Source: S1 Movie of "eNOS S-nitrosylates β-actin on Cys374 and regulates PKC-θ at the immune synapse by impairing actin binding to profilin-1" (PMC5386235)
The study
The authors ask whether nitric oxide (NO) made by the enzyme eNOS affects the actin cytoskeleton and signalling proteins at the immune synapse, the contact a T cell forms with an antigen-presenting cell. They use human CH7C17 Jurkat T cells, with and without eNOS, and Raji B cells pulsed with the superantigen SEB as presenting cells.

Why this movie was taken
It is the control for a comparison with eNOS knockout cells. The T cells are a CRISPR/Cas9 control clone that still expresses eNOS. They carry LifeAct-EGFP (green, marks F-actin) and were loaded with the NO probe DAR-4M AM (red, reports NO) before meeting the Raji cells, which are not given either label. One panel: a 3D reconstruction of the synapse region from live confocal Z-stacks, maximal projection, shown in a tilted box with a grid. The printed clock runs from 0 to 648 s over 37 frames, about 18 s apart. Scale bar 5 µm.

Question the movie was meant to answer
How are F-actin and the NO signal distributed in the synapse region of a control T cell, and do their amount and position change over time?

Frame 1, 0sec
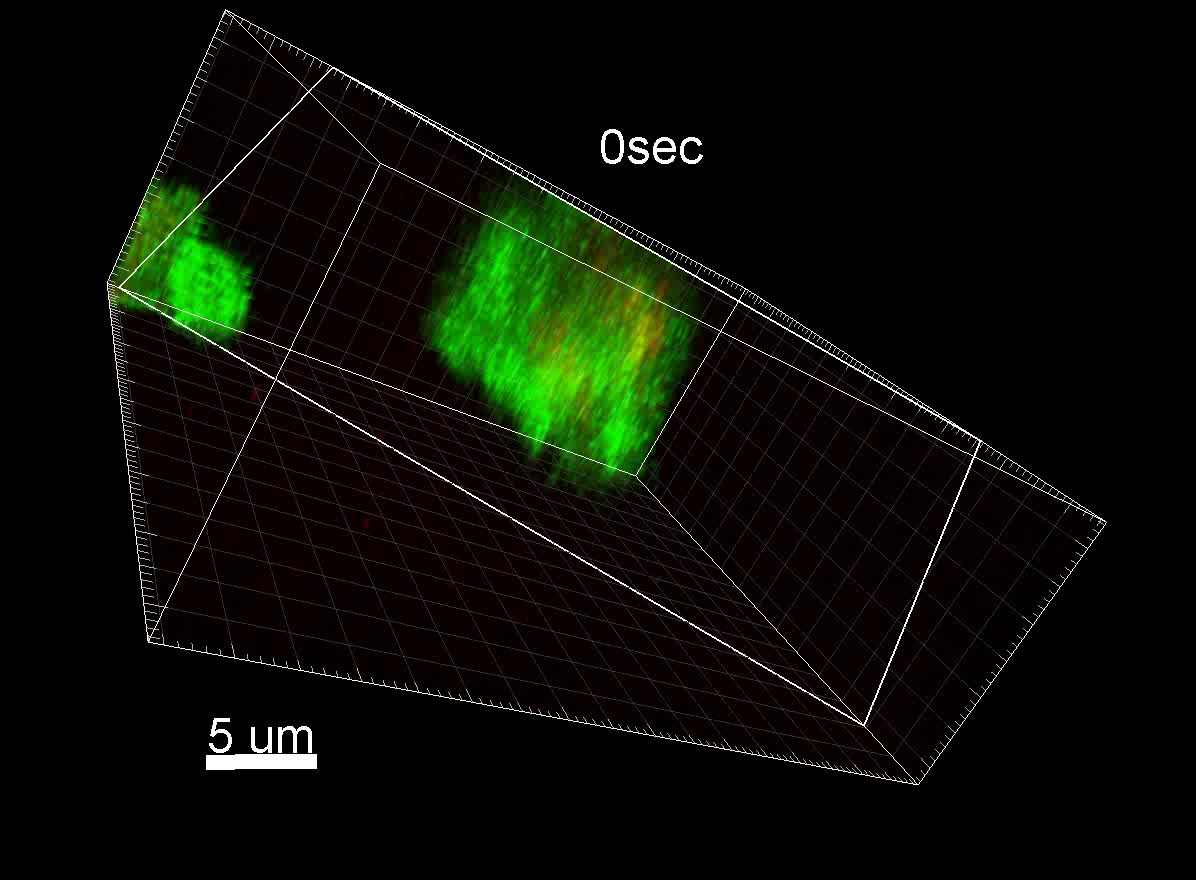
A T cell that recognises antigen on a presenting cell builds an immune synapse. Here SEB bridges MHC class II on the unlabelled Raji cell to the T-cell receptor. In T cells generally, receptor signalling drives Arp2/3- and formin-dependent actin polymerisation, which spreads the contact and often leaves an actin-rich rim around a cleared centre. It also raises calcium, which with calmodulin activates eNOS, an enzyme reported at the T-cell Golgi (PMC11678294). NO can modify nearby protein cysteines, so the experiment asks whether it influences this actin network. This clone keeps eNOS and provides the baseline.

At the start, the main T cell has abundant F-actin across the reconstructed region, about 12 µm wide. LifeAct is uneven, with dense patches toward the margins and short protrusions at one edge, but no clean ring. The NO signal is weaker and confined mainly to one side and part of the interior, where it overlaps F-actin; it may reflect a local eNOS pool. DAR-4M reacts essentially irreversibly (PMC9903068), so this signal reports accumulated NO, some possibly made before contact. More LifeAct-labelled material at the volume's edge is probably another T cell. Because the Raji cell is invisible, the contact face and synapse age can't be read directly; vertical streaking probably reflects poor axial resolution.

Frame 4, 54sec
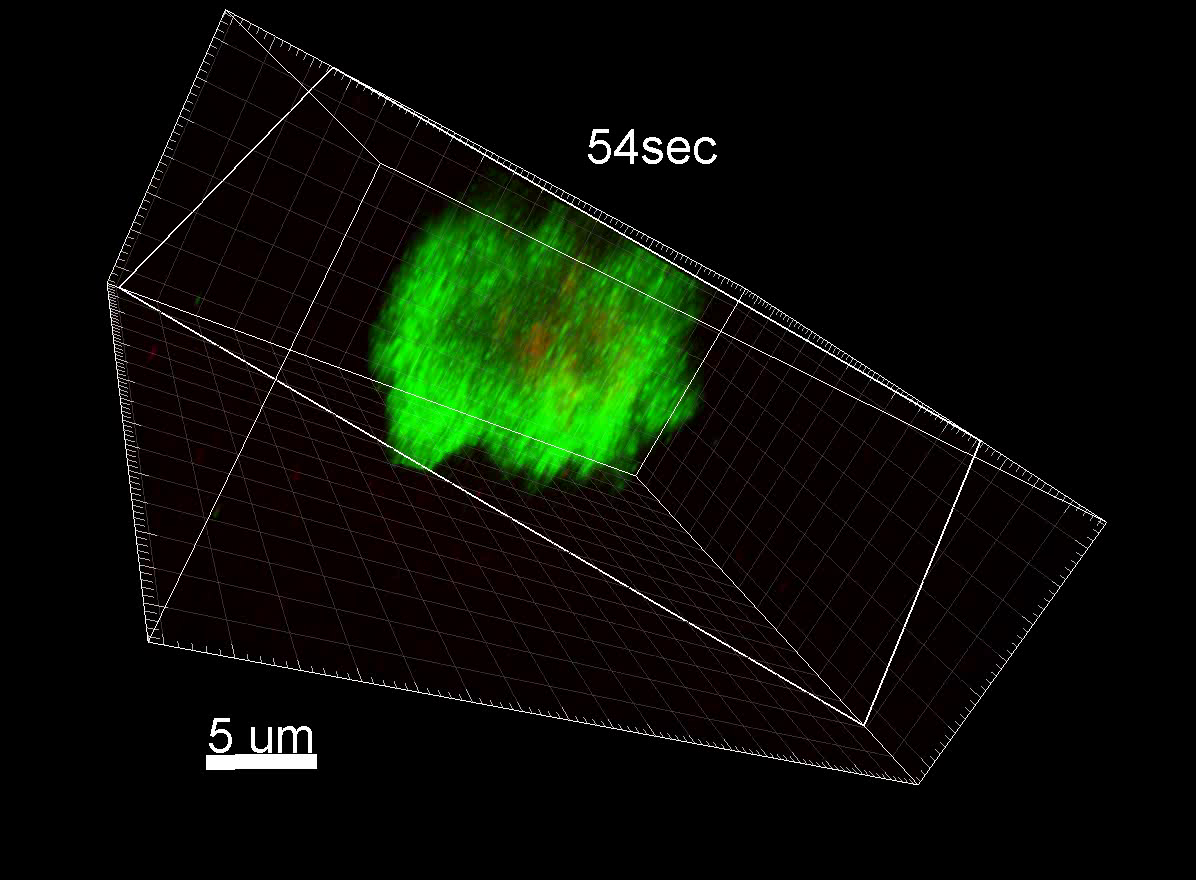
The T cell is spreading and reorganising its actin into a thicker margin around a thinner centre, as expected when receptor signalling drives polymerisation at a growing synapse. By 18 s it first shifts about 2 µm sideways, drawing in one flank by 2-3 µm while the opposite one pushes out a broad lobe. A second lobe follows beside it by 36 s, and by 54 s the gap between them has largely filled. From 18 to 54 s the LifeAct region widens from roughly 13 to 15 µm, its area grows by half, and its edges brighten, leaving an incomplete ring. Lobes this broad and fast suggest Arp2/3-driven lamellipodia, probably with actin cleared or disassembled centrally, although cell tilting could contribute to this view.

The NO signal falls by almost half by 18 s, as the bright spot at one edge disappears. DAR-4M product persists, so that material probably left the imaged volume as the cell shifted. The remaining signal then rises by about half by 54 s and lies deeper inside the cell, with less overlap, mainly because the actin margin has grown out past it. New NO synthesis could add to this rise, but so could more of the cell entering the volume. The neighbouring labelled material is gone by 18 s, probably having left the volume.

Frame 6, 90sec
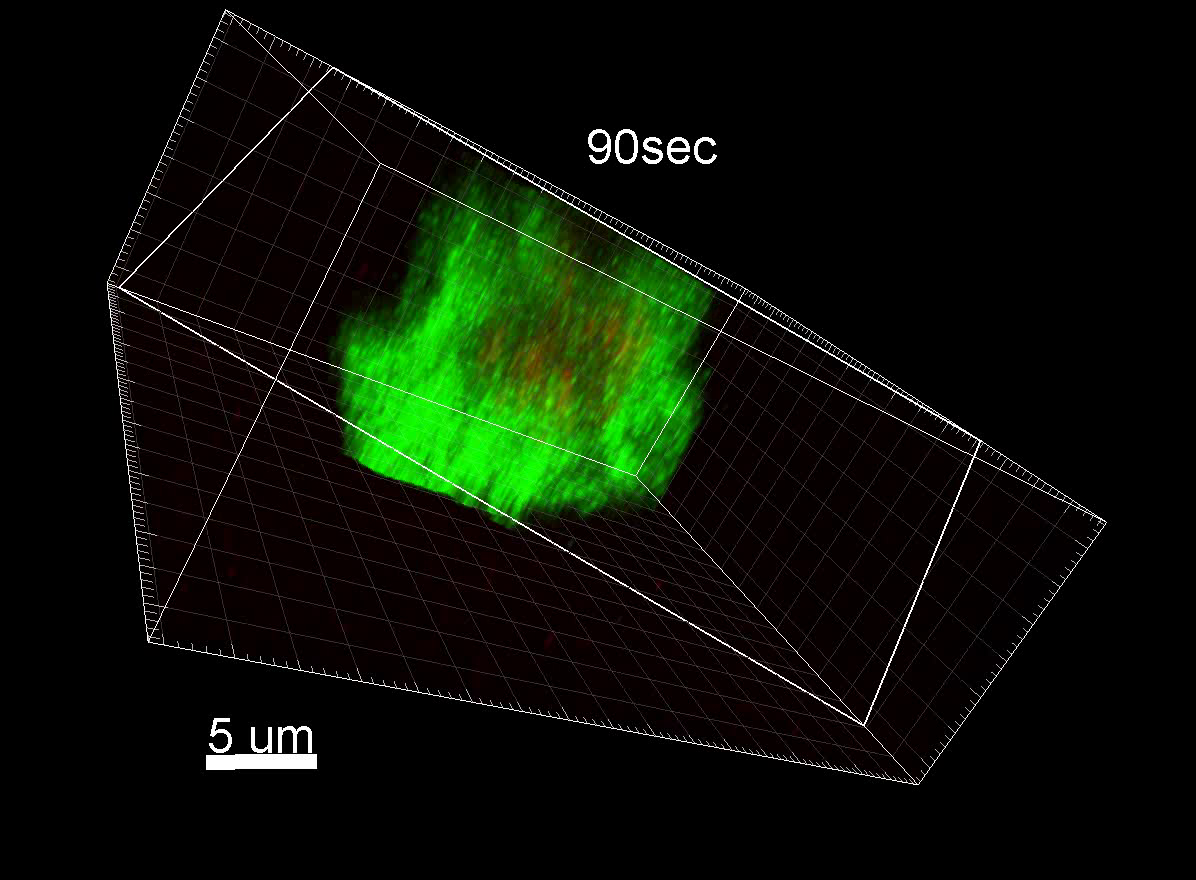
The T cell is still enlarging its actin-rich region, mostly on one side, while the centre stays thin. One flank pushes out a lobe by roughly 1.5 µm, most of it between 72 and 90 s, a speed consistent with Arp2/3-driven lamellipodial growth. A lower notch in the margin, still open at 54 s, narrows at 72 s as short fingers extend, then closes into a thick band of F-actin. The opposite margin is thinner, so the ring remains incomplete and lopsided. The straight-cut edge of the lobe suggests it reaches the limit of the imaged stack, so its full extent may be hidden.

The NO signal stays in the actin-poor interior but spreads from a compact patch into a wider, speckled zone by 90 s. Its total dips at 72 s and by 90 s is about a quarter above the 54 s level. The imaged F-actin grows by a similar proportion, so the rise may simply reflect more of the cell entering the volume, although some new NO could contribute.

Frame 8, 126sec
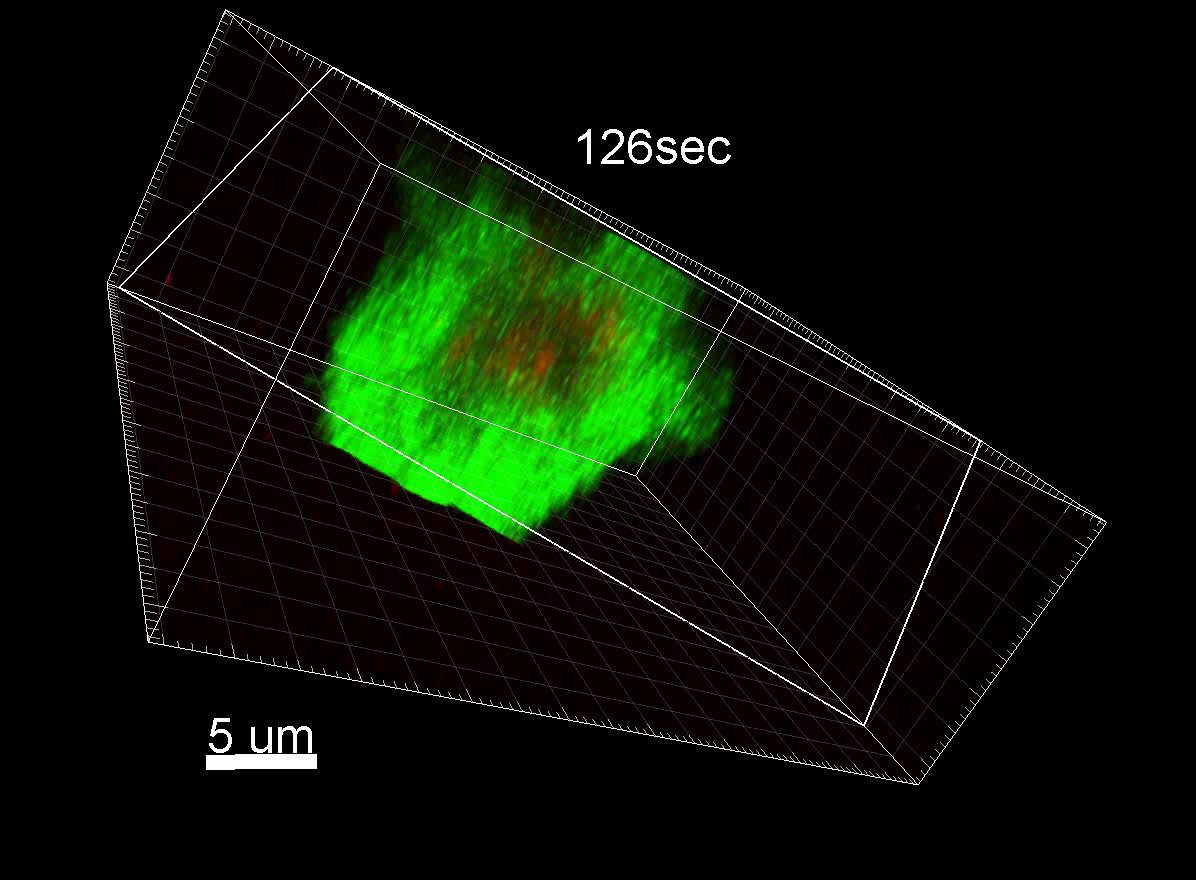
The T cell is consolidating its actin-rich margin while its edge keeps remodelling. A cleft opens in the thick band of F-actin at 108 s and is filled by 126 s. The notch above it on the same flank also fills, so dense F-actin now wraps more smoothly around the thin centre. On the opposite flank, a thinner lobe pushes out about 1 µm as the adjoining edge draws inward, leaving a concave border. The region widens from roughly 17 to 19 µm. Such local gain and loss suggests continuing Arp2/3-driven polymerisation balanced by disassembly or myosin-driven retraction, though folding or tilting of the edge could contribute. The ring is still faint on the side farthest from the thick band.

The NO signal remains in the actin-poor interior and stands out better against the surrounding F-actin, with a few brighter spots. Its area and total hold nearly level, so the spread seen by 90 s pauses here. LifeAct over the NO-rich zone has thinned since 90 s, which could explain the clearer signal without new NO synthesis.

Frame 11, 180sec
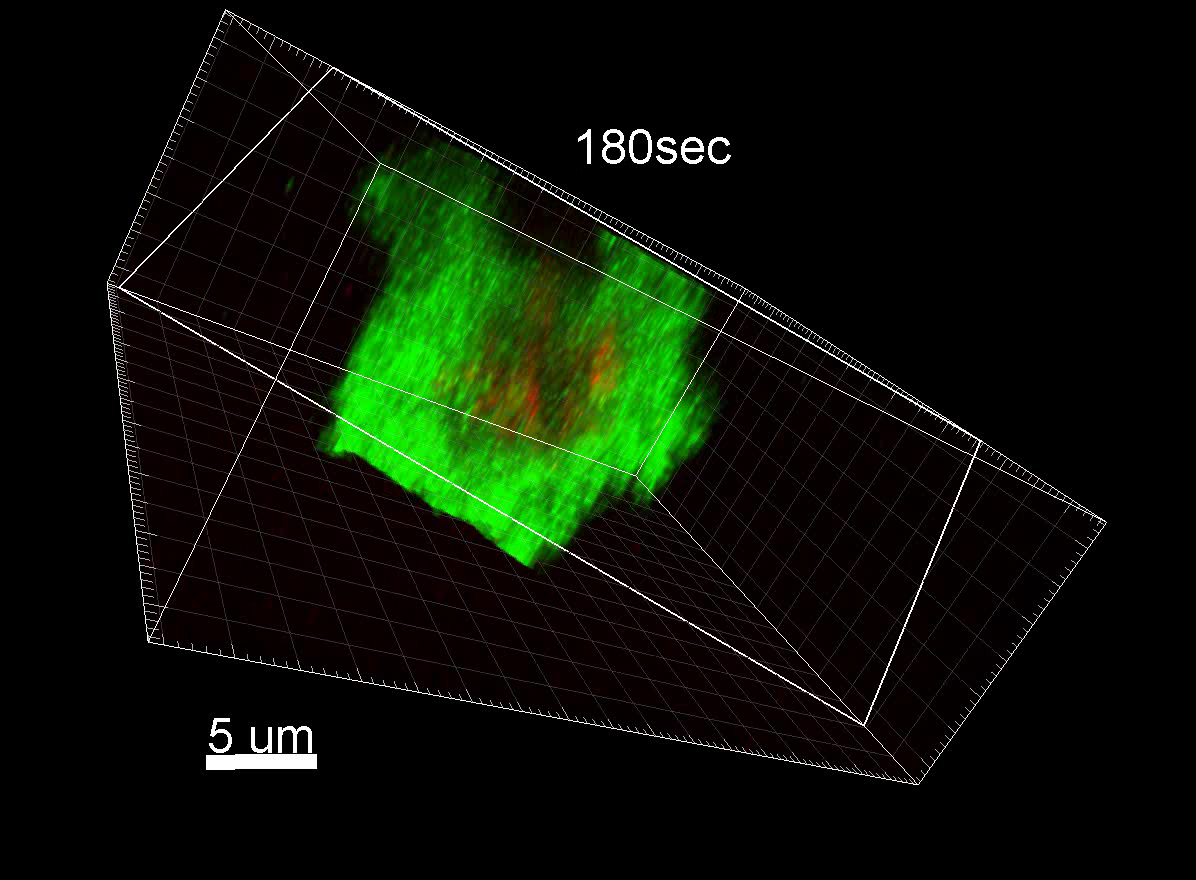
The T cell is redistributing its actin from one dense band into two arms around a thin centre, making the margin a lopsided horseshoe rather than a closing ring. The thick band thins and dims while F-actin strengthens along the far flank, where a lobe broadens and brightens by 180 s. Between the arms, the actin-poor zone opens toward the already faint side. The concave border seen at 126 s sharpens into a deep notch at 144 s, then largely fills by 162 s, while the lobe beside it pulls back slightly. This suggests local polymerisation and disassembly or retraction, without much net spreading, though tilting could exaggerate the opening. The consolidation I described at 126 s was therefore temporary.

The NO signal shifts about 1.5 µm toward the thick band and gathers into two patches, one against the inner edge of an arm. The cell border there moves about 1 µm the same way, but the cell as a whole moves only about 0.3 µm, so much of this is probably relocation inside the cell. The signal also rises by roughly 10-15% and its patches brighten, while total F-actin stays level. That is the first rise not matched by spreading: modest NO synthesis could cause it, as could labelled material moving into the imaged volume.

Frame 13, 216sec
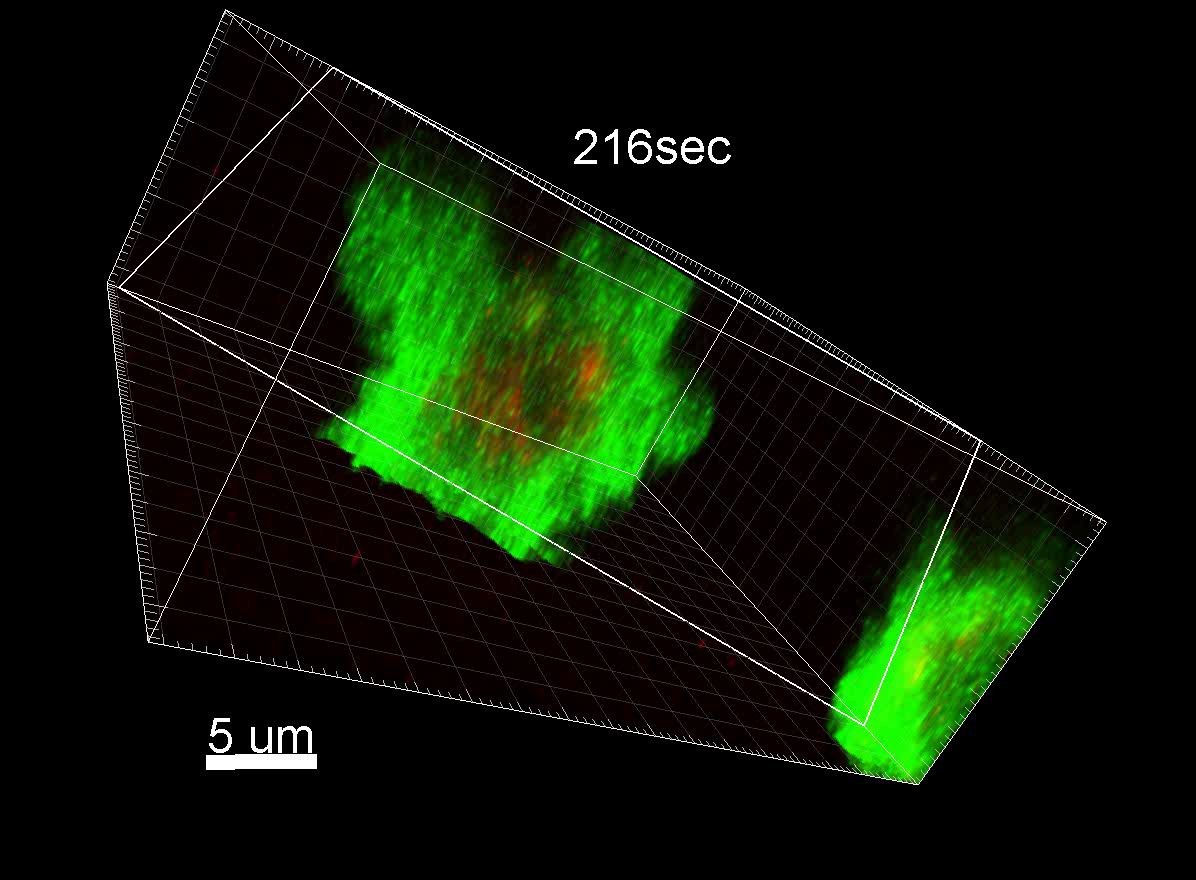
The T cell keeps its lopsided actin horseshoe but reshapes the outer border, growing in some places while pulling in at others. The far-flank lobe pushes out up to 2 µm, while the margin below it draws in by about 1 µm. On the opposite flank, the edge retracts above a lobe that barely advances, so the lobe becomes rounded. This balance points to Arp2/3-driven protrusion alongside myosin-driven retraction or disassembly, with little net spreading.

The NO signal still occupies the actin-poor centre. The patch against the inner edge of one arm persists and brightens by about a fifth, while the other breaks into a diffuse, speckled zone. A faint spot toward the open side now overlaps some F-actin. The total creeps up by another 5-10% with no gain in F-actin, which fits slow NO accumulation on top of redistribution better than a sudden surge.

A second labelled T cell enters the volume, faint at 198 s and actin-dense by 216 s, with its own internal NO signal overlapping F-actin. Its front advances at least 3 µm in 18 s, fast for a crawling Jurkat cell, so drift or contact with an unseen cell may help move it.

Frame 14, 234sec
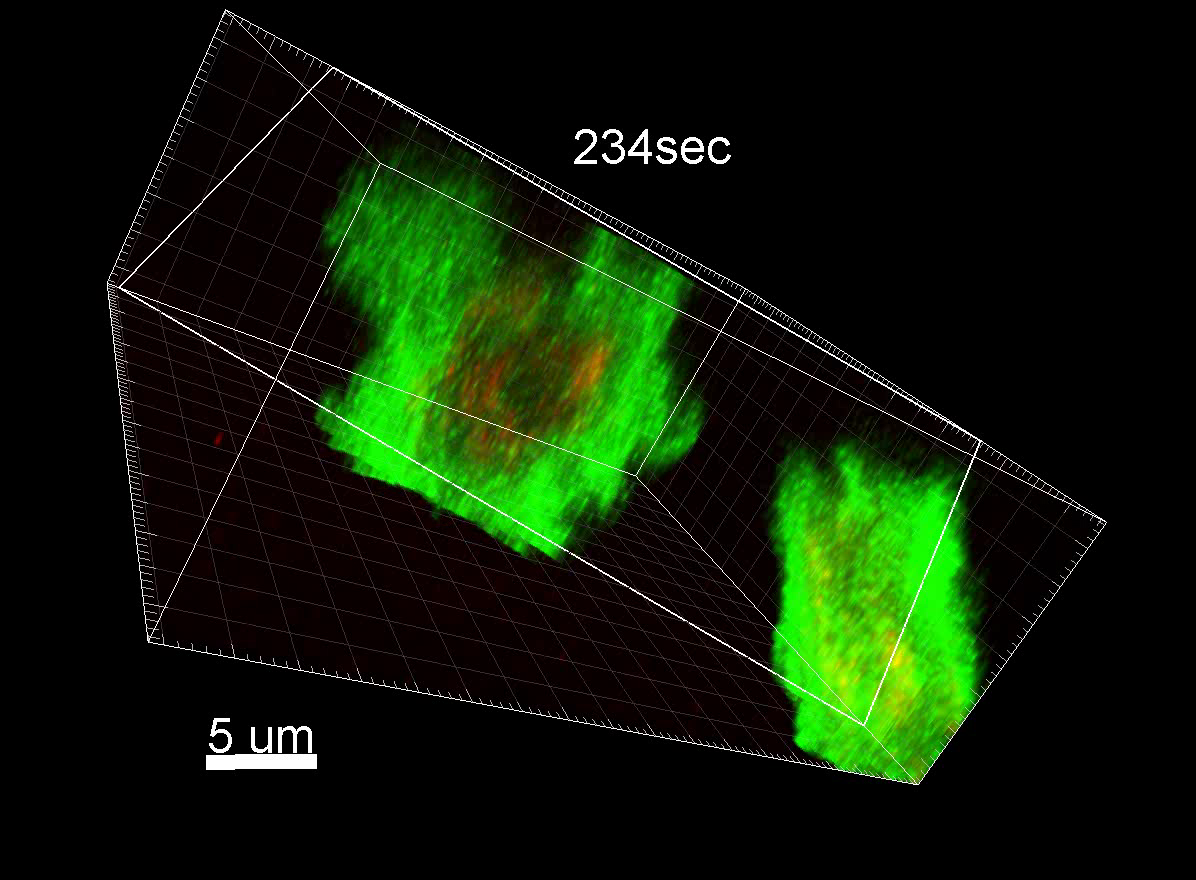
The second T cell is being carried bodily into the volume toward the main cell, rather than only extending a protrusion. Its leading side advances another 3-5 µm in 18 s and its far flank, previously outside the stack, comes into view, showing a body about 9 µm wide. Such whole-cell displacement is much faster than typical T-cell crawling, so drift or being pulled by an unseen Raji cell is more likely than actin-driven migration alone. F-actin is dense along both flanks and ends in short protrusions at the front. NO signal lies in the thinner interior, still overlapping F-actin; its larger area mostly reflects more of the cell being imaged, not new synthesis.

The main T cell keeps its horseshoe. Its far-flank lobe pushes out up to 1 µm, while the rounded lobe opposite shrinks slightly. NO signal now forms a broken ring around a dim core: the bright patch persists with little dimming, and diffuse areas spread along the inner edges of the actin. The labelled area grows by roughly a tenth but the total only slightly, so most of this is redistribution, with at most a small addition of new product.

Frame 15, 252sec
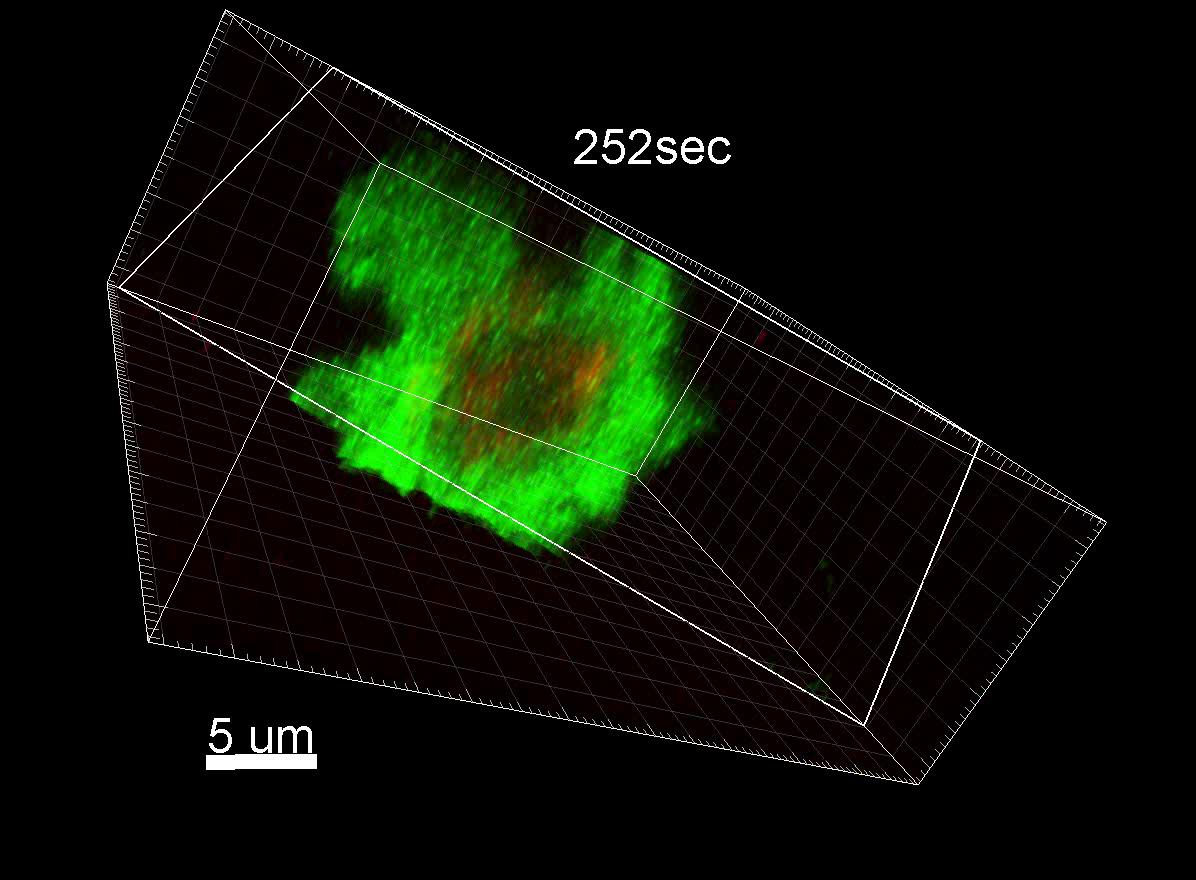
The second T cell was only passing through: within 18 s its whole body, about 9 µm wide, leaves the imaged volume, with only faint specks of LifeAct left behind. The main cell stays in place, so stage drift can't explain this. The visitor was probably loosely attached and swept by fluid, or carried by an unseen cell, rather than crawling.

The main T cell remains spread and keeps remodelling its actin margin. On one flank a lobe pushes out about 1.5 µm while the border above it cuts inward by roughly 1 µm, leaving a deep notch. On the opposite flank the rounded lobe tapers to a point and the gap below it fills, so F-actin wraps more continuously around the centre, except on the faint side. Local Arp2/3-driven growth beside retraction or disassembly fits this.

The NO signal keeps its broken ring around a dim core, and its bright patch stays against the actin's inner edge. The total does not rise over this step.

